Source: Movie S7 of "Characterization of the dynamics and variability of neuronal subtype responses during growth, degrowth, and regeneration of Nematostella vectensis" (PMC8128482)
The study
The authors follow identified neuron types in living Nematostella polyps while the animals are fed, starved, or cut in two and left to regenerate, and also test the animals' behaviour.

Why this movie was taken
It is part of a poking assay given to the same animals before and after amputation. The polyp was bisected and its aboral (non-mouth) part kept, unfed; it is filmed 7 days after amputation. In Nematostella the tentacles surround the mouth, at the oral end. No paralytic was used. Once the tentacles were relaxed, a toothpick was slowly brought in and its tip aimed at the oral region. Single transmitted-light view, greyscale, no fluorescent marker shown; the toothpick is the large dark object entering the field. The exact genotype and size class of this animal are not stated. The caption gives 7 s at 3 frames per second; no clock or scale bar is visible. The caption says it is the animal of Movie S1 (a starvation-series movie); Movie S6, the pre-bisection test, may be meant.

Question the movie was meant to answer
What, if anything, does the animal do when touched at its oral end 7 days after amputation, and which parts of the body are involved?

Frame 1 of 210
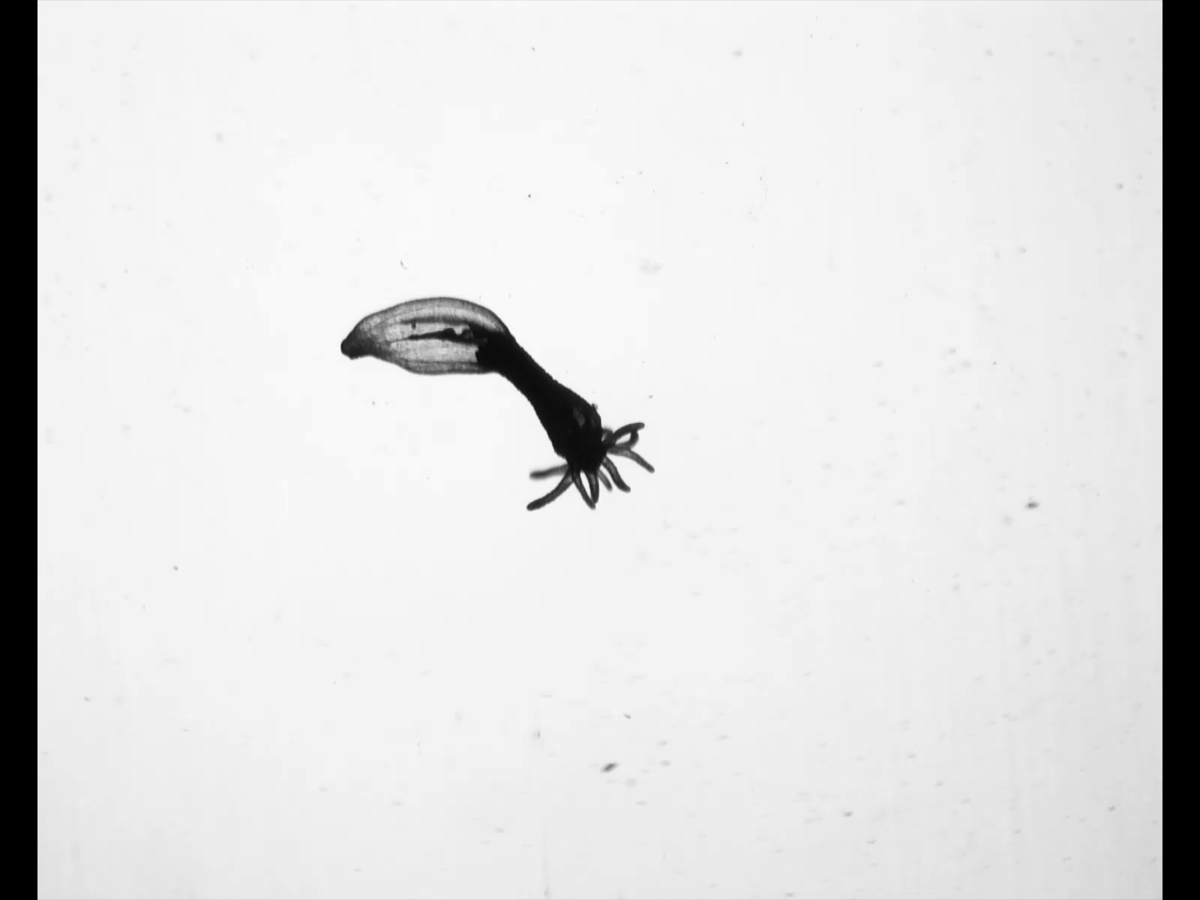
This aboral fragment has rebuilt an oral end in the seven days since it was cut: a crown of separate tentacles now stands where the amputation removed the mouth and everything around it. This fits earlier work, in which bisected polyps re-formed tentacles, mouth, pharynx and retractor connections within about four days (PMC3553063). A Nematostella polyp is a two-layered tube around a water-filled gut cavity. From other work, each mesentery carries longitudinal parietal and retractor muscles, ring muscle spans the column wall between them, and each tentacle has its own outer longitudinal muscle (PMC4088927). These work against the gut fluid as a hydrostatic skeleton, and a diffuse nerve net without a brain carries signals among them.

The poke therefore asks whether sensory cells in the new oral tissue can drive muscle, and whether that drive stays in the tentacles or reaches the old column.

At present the animal is at rest and untouched, with no toothpick in view. Its tentacles are extended and splayed, as expected when their longitudinal muscles are relaxed. The aboral column is swollen with fluid and thin-walled enough to show mesenteries running lengthwise. The oral column is narrow and opaque, so tissue is packed there; circular contraction, perhaps part of a peristaltic wave, is likely, though dense regenerated tissue including a new pharynx could contribute. One still frame cannot separate these.

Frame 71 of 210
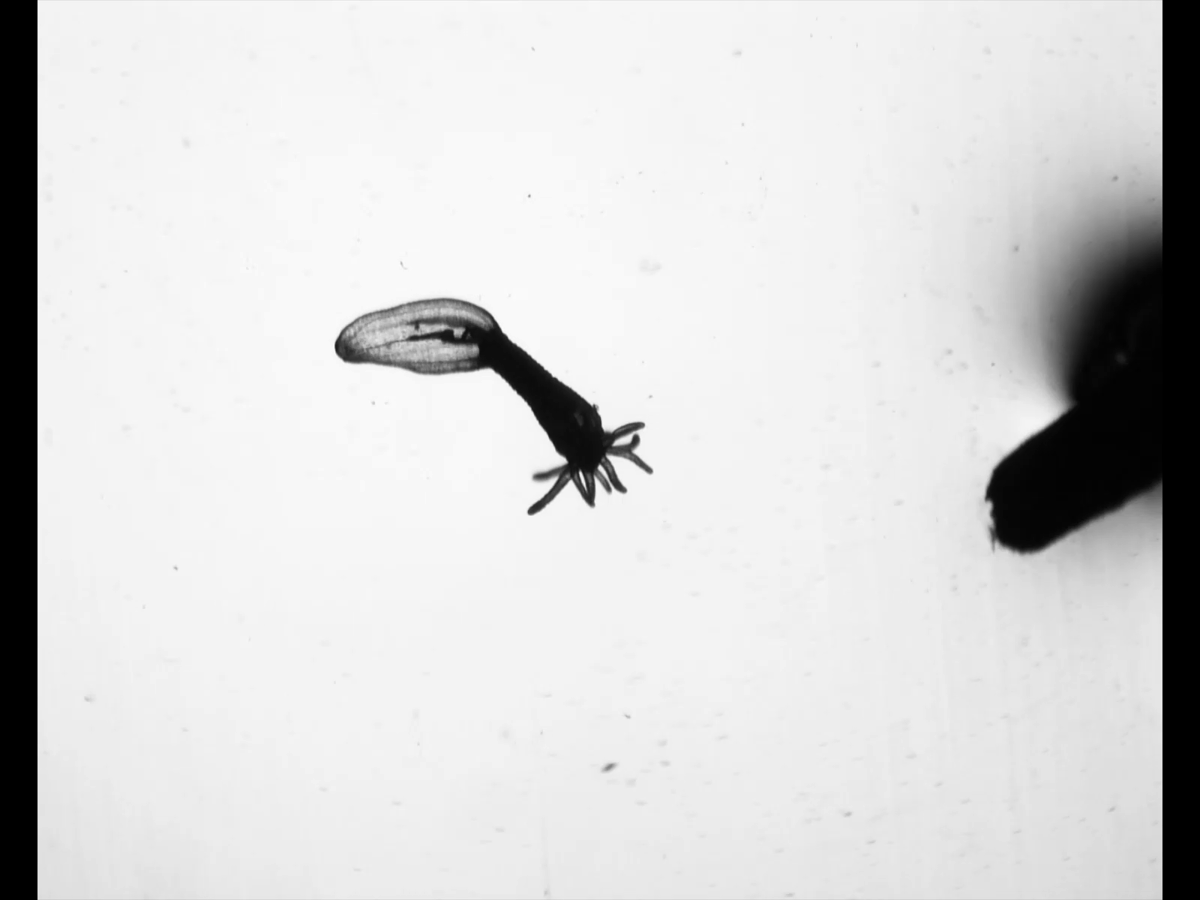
The animal is still in its resting state, because the toothpick has come into view but stops well short of the tentacles. The tentacles stay extended and splayed with only slight shifts in posture, and the oral end holds its place. The approach alone, with whatever water movement or shadow it brings, has therefore not triggered visible withdrawal.

Meanwhile the old aboral column makes a slow movement of its own. Its tip, pinched and dark before, fills out steadily until it is rounded, while the wall of the swollen column draws in slightly just beside the narrow column. The front of the packed, opaque tissue inside stays where it was, so what changes is mainly the outline. Muscle at the tip has probably relaxed as circular muscle tightened a little at the other end of the chamber, pushing gut fluid into the tip. The pinched tip may be the end of an earlier peristaltic wave: in the companion movie of another polyp seven days after amputation, constrictions travel aborally, pinch the tip, and the tip then refills. Nearly all of the filling happens before the toothpick is in view, so it is spontaneous rather than a response, and sets the baseline for the touch.

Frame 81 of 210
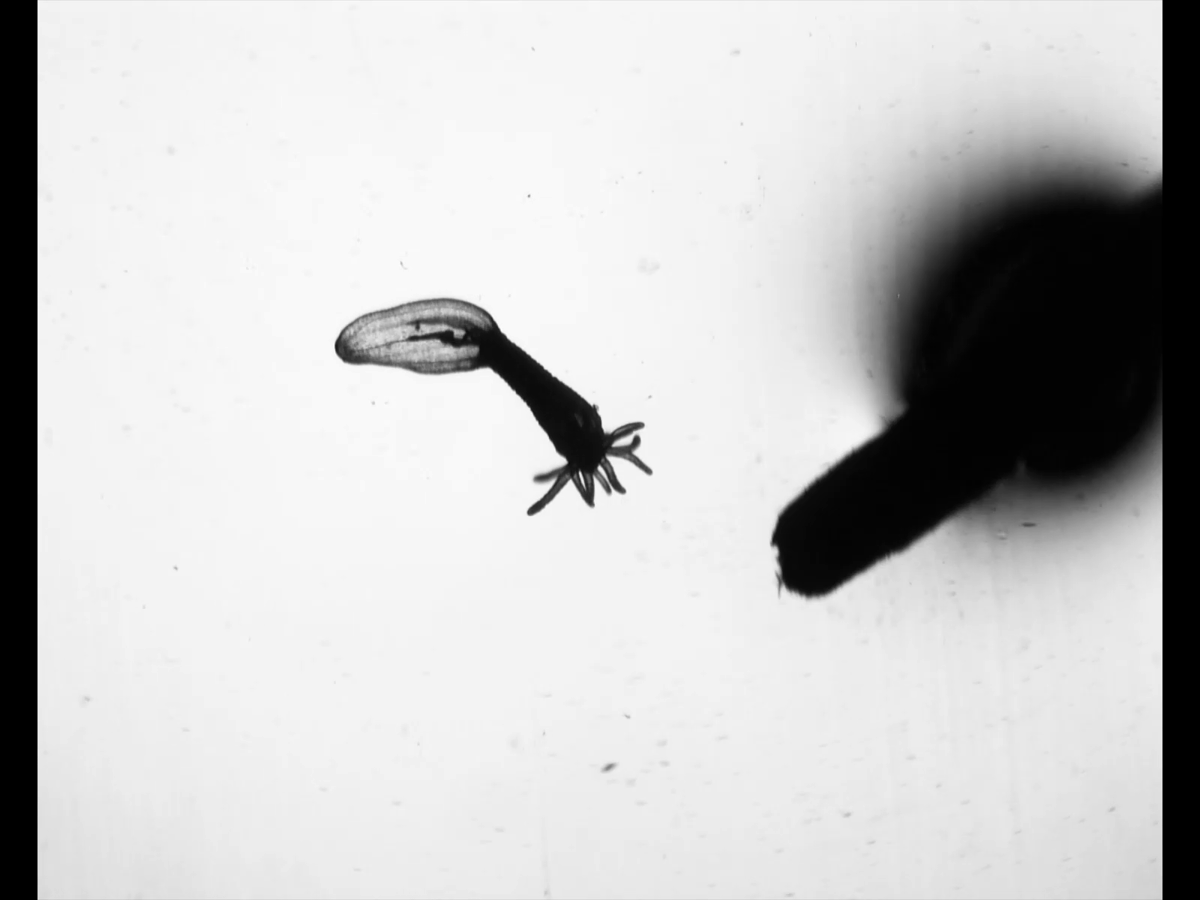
The animal still does not respond. Its new tentacles stay extended and splayed, and neither the oral end nor the column shortens or bends, even though the toothpick has closed from about one body length away to less than half. Water pushed ahead of the tip may be reaching the tentacles. If so, it has not yet driven visible contraction through the sensory cells and nerve net, or the muscle response has not had time to appear: at the stated length and rate, only about a third of a second has passed.

The old aboral column also holds its shape, with its tip still rounded and the edge of the narrow region in place. Its earlier small movement has therefore not built into a withdrawal, which fits slow spontaneous muscle activity. Because there has been no contact, this stillness says nothing yet about whether the regenerated tissue senses touch.

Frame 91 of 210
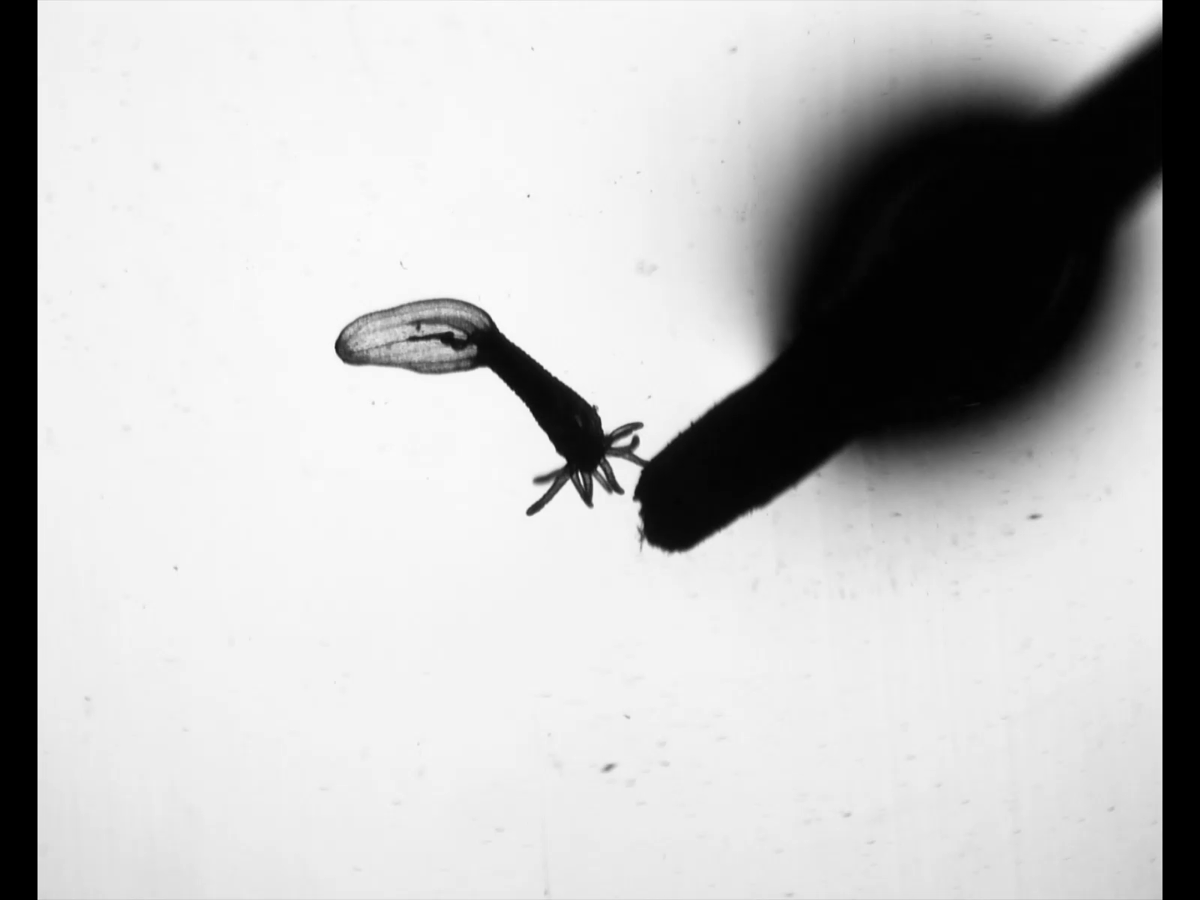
The toothpick has now reached the new oral crown, and the animal still shows no contraction. The tip of one tentacle on the near side meets the toothpick's edge, so first contact has probably happened, although in this single projected view the two could overlap at different depths. That tentacle keeps its length, with at most a slight shift at its end, which pushed water or the toothpick itself could cause without muscle. Its neighbours stay splayed, and the column and swollen aboral end keep their shape.

If the tentacle is touched, mechanosensory cells and stinging cells at its surface are likely the first to detect it, but their activation cannot be seen here. The longitudinal muscle of the tentacle has not visibly shortened, nor have the retractors of the column. Contact can be at most about a third of a second old, so a response delay, or a touch too light to recruit the nerve net, explains this as well as unresponsive regenerated tissue.

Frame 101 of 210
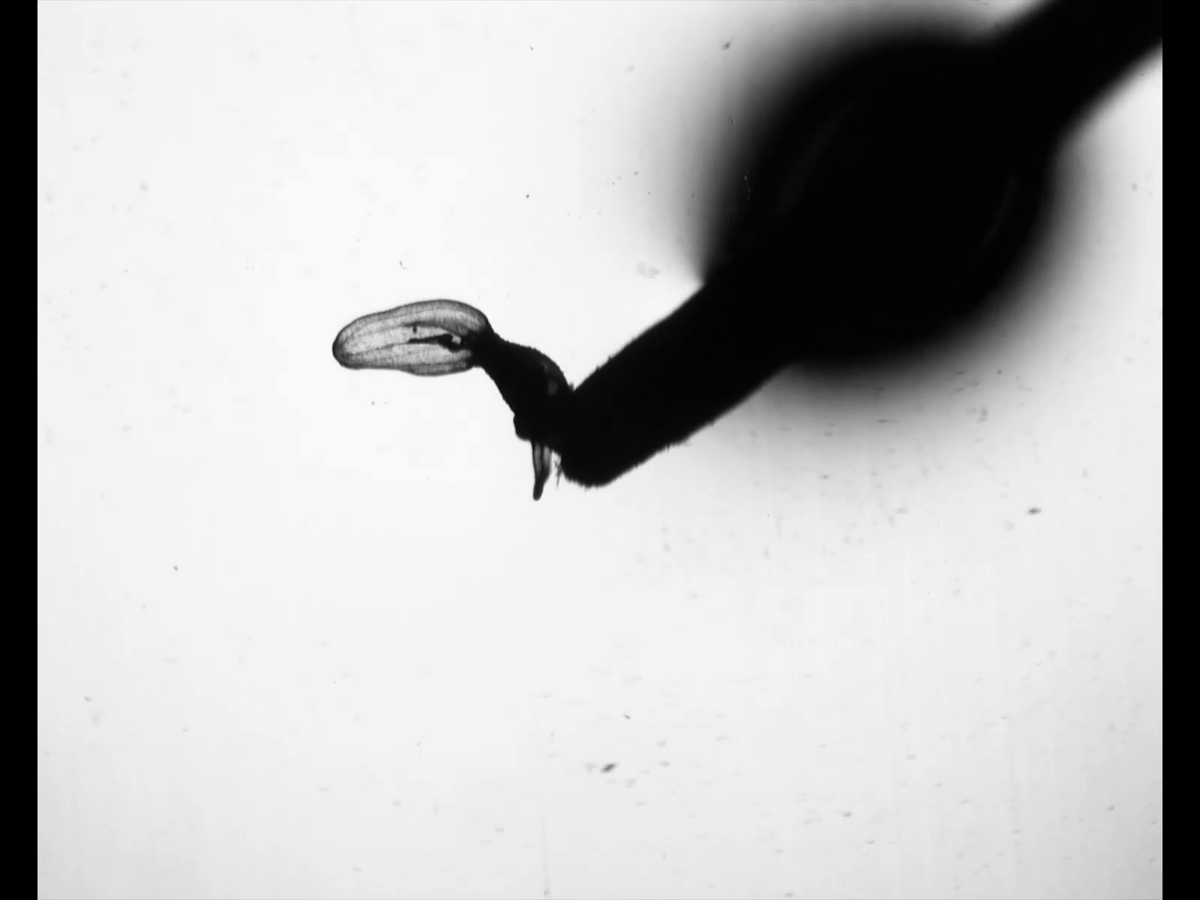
The toothpick is now pressing into the regenerated oral end, and the oral column gives way. Contact is no longer in doubt: the oral end is displaced aborally along the toothpick's path, and the narrow column becomes about a third shorter, thicker and bowed. A soft, fluid-supported tube would buckle like this under load, so passive compression could explain most of the change. Retractor contraction may add to it, but cannot be separated while the toothpick is pushing.

The tentacles give a stronger hint of activity. The far-side ones no longer splay into open water, where the toothpick would not hide them; one or a few tentacles remain visible, bunched and pointing away from the column. The others may have shortened, or been swept together or behind the toothpick.

The old aboral column stays swollen and shifts only slightly, probably from the push. Within about a third of a second, neither pressure nor nerve-net signalling has visibly contracted it.

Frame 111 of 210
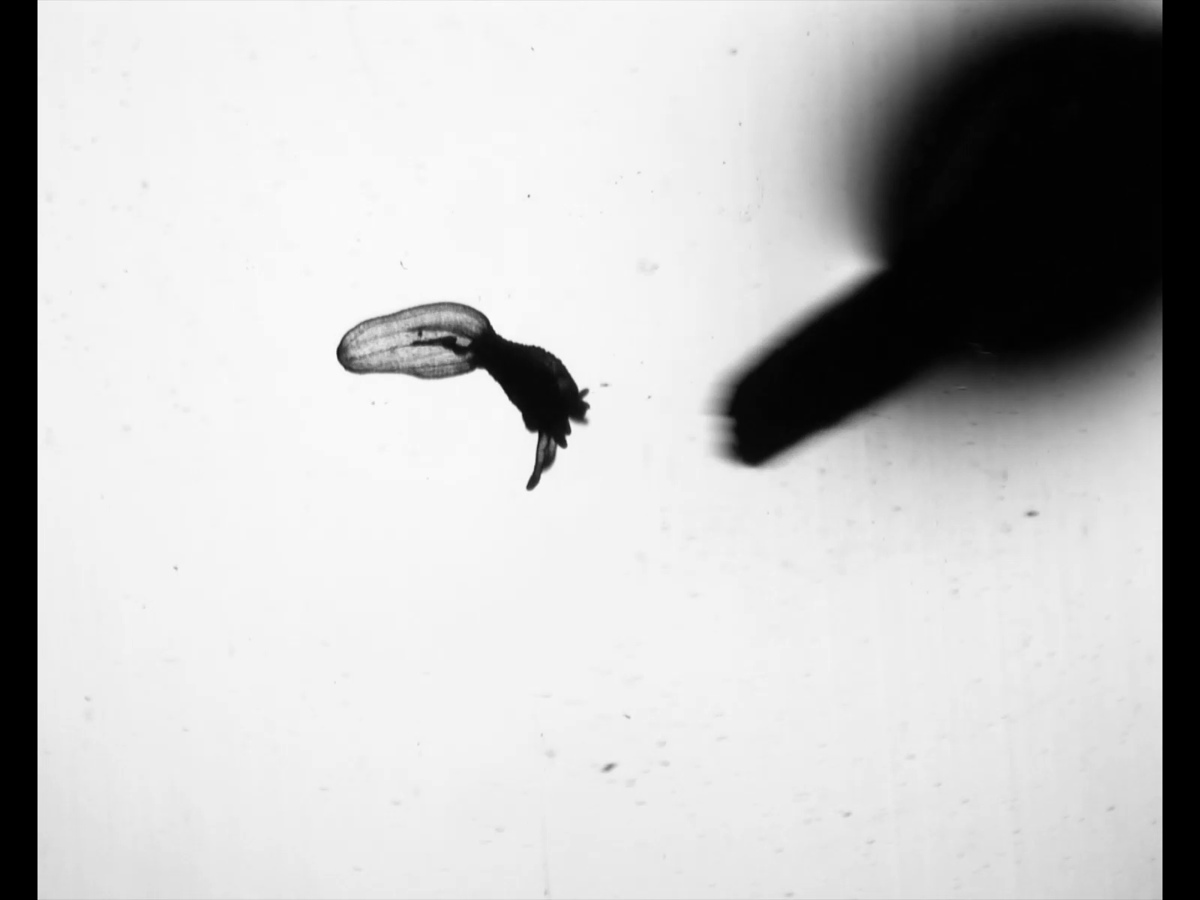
The new oral end has contracted, and now it can be seen without a load on it. The toothpick has pulled clear, yet most tentacles are short, thick stubs around the mouth and the oral column stays short, broad and bent, roughly a quarter shorter than at first contact. A merely buckled, fluid-filled tube should begin to spring back, so this strengthens the case for active shortening, probably by the tentacles' longitudinal muscle and the retractors of the oral column. In other Nematostella polyps a touch makes tentacles contract locally, and strong or repeated touch recruits the column's longitudinal muscle as well (PMC8846589). Slow elastic recovery could still account for part of the column's shape, but hardly for so many stubby tentacles.

The regenerated tissue therefore very likely senses touch and drives muscle, at the stated rate within a fraction of a second. The response is uneven: on the far side one tentacle remains about as long as before and translucent, and a second lies partly hidden alongside it, so their muscle has not fully contracted. They may have received less stimulus. Uncut polyps in the companion poking movies also keep some tentacles extended after a poke, so this need not be a defect of regeneration.

The old aboral column is still swollen and nearly unchanged in length. So far, contraction has not visibly spread there from the oral end.

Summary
Nematostella works as a fluid-filled tube whose muscles shorten or narrow it, coordinated by a diffuse nerve net. Seven days after losing its oral half, this aboral fragment has a new tentacle crown. Times follow the stated 7 s; the movie holds 21 distinct pictures, a third of a second apart at the stated rate, so anything faster is unresolved. From 0 to 2.3 s the animal rests with its tentacles splayed, while the aboral tip fills out slowly and spontaneously. The nearing toothpick triggers no visible withdrawal by 2.7 s. At about 3.0 s it apparently meets one tentacle, still without visible shortening. By 3.3 s it pushes the oral end aborally, and the oral column bends, shortens and thickens, at least partly under load. By 3.7 s the toothpick has pulled clear, yet most tentacles are stubs and the oral column stays short, so tentacle longitudinal muscle and probably column retractors have contracted. Two far-side tentacles stay long. From 4.0 s to the end the body stays short and the stubs lengthen only slightly. Meanwhile a constriction between the two parts creeps aborally: the swollen aboral chamber loses about a quarter of its length and some 40% of its translucent area, while the oral column widens by nearly a fifth and turns partly translucent. The outline area of the whole animal hardly changes, so gut fluid has probably moved from the aboral chamber into the oral column.

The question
Largely answered. Touched at its regenerated oral end, the animal contracts locally and fast: most tentacles shorten, and the adjoining oral column very probably does too. Frames 71 to 91 show the extended baseline, frame 101 the push, and frames 111 to 210 the contraction persisting without load, which argues against passive compression. New oral tissue can therefore very likely sense touch and drive muscle by day 7. The cut plane is not visible, so the shortened oral column probably includes old tissue. The aboral chamber does not withdraw at once, but it shrinks slowly afterwards as the constriction advances. The uncut animal of Movie S6 responds in the same general way: tentacles and oral column shorten, some tentacles stay long, the aboral end stays swollen, and a constriction creeps aborally before and after the poke. One poke in one animal cannot show whether the strength of the response equals that before amputation, or which cells carry it.

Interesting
1. The constriction advances aborally after the touch. Before it, the chamber's translucent area rose slightly; afterwards it fell steadily. This could be an ordinary peristaltic wave, since untreated polyps make at least one a minute and waves travel aborally (PMC6825365), or the touch may have triggered or hastened it. Confidence is high for the movement, low for the cause. Filming many polyps with and without a poke, timed to the wave cycle, would test this.

2. The oral column, opaque at rest, turns partly translucent as it widens. Its darkness therefore came largely from contraction and packed tissue rather than from dense regenerated tissue alone. Confidence is moderate. Dye in the gut cavity would show whether the fluid comes from the aboral chamber or through the mouth.

3. Two far-side tentacles stay long while their neighbours shorten. They may have received less stimulus, or their innervation or muscle may be less mature; uncut polyps also spare some tentacles, which favours the first. Confidence is high that they are spared, low about why. Poking tentacles individually, then staining their nerves and muscle, would separate these.

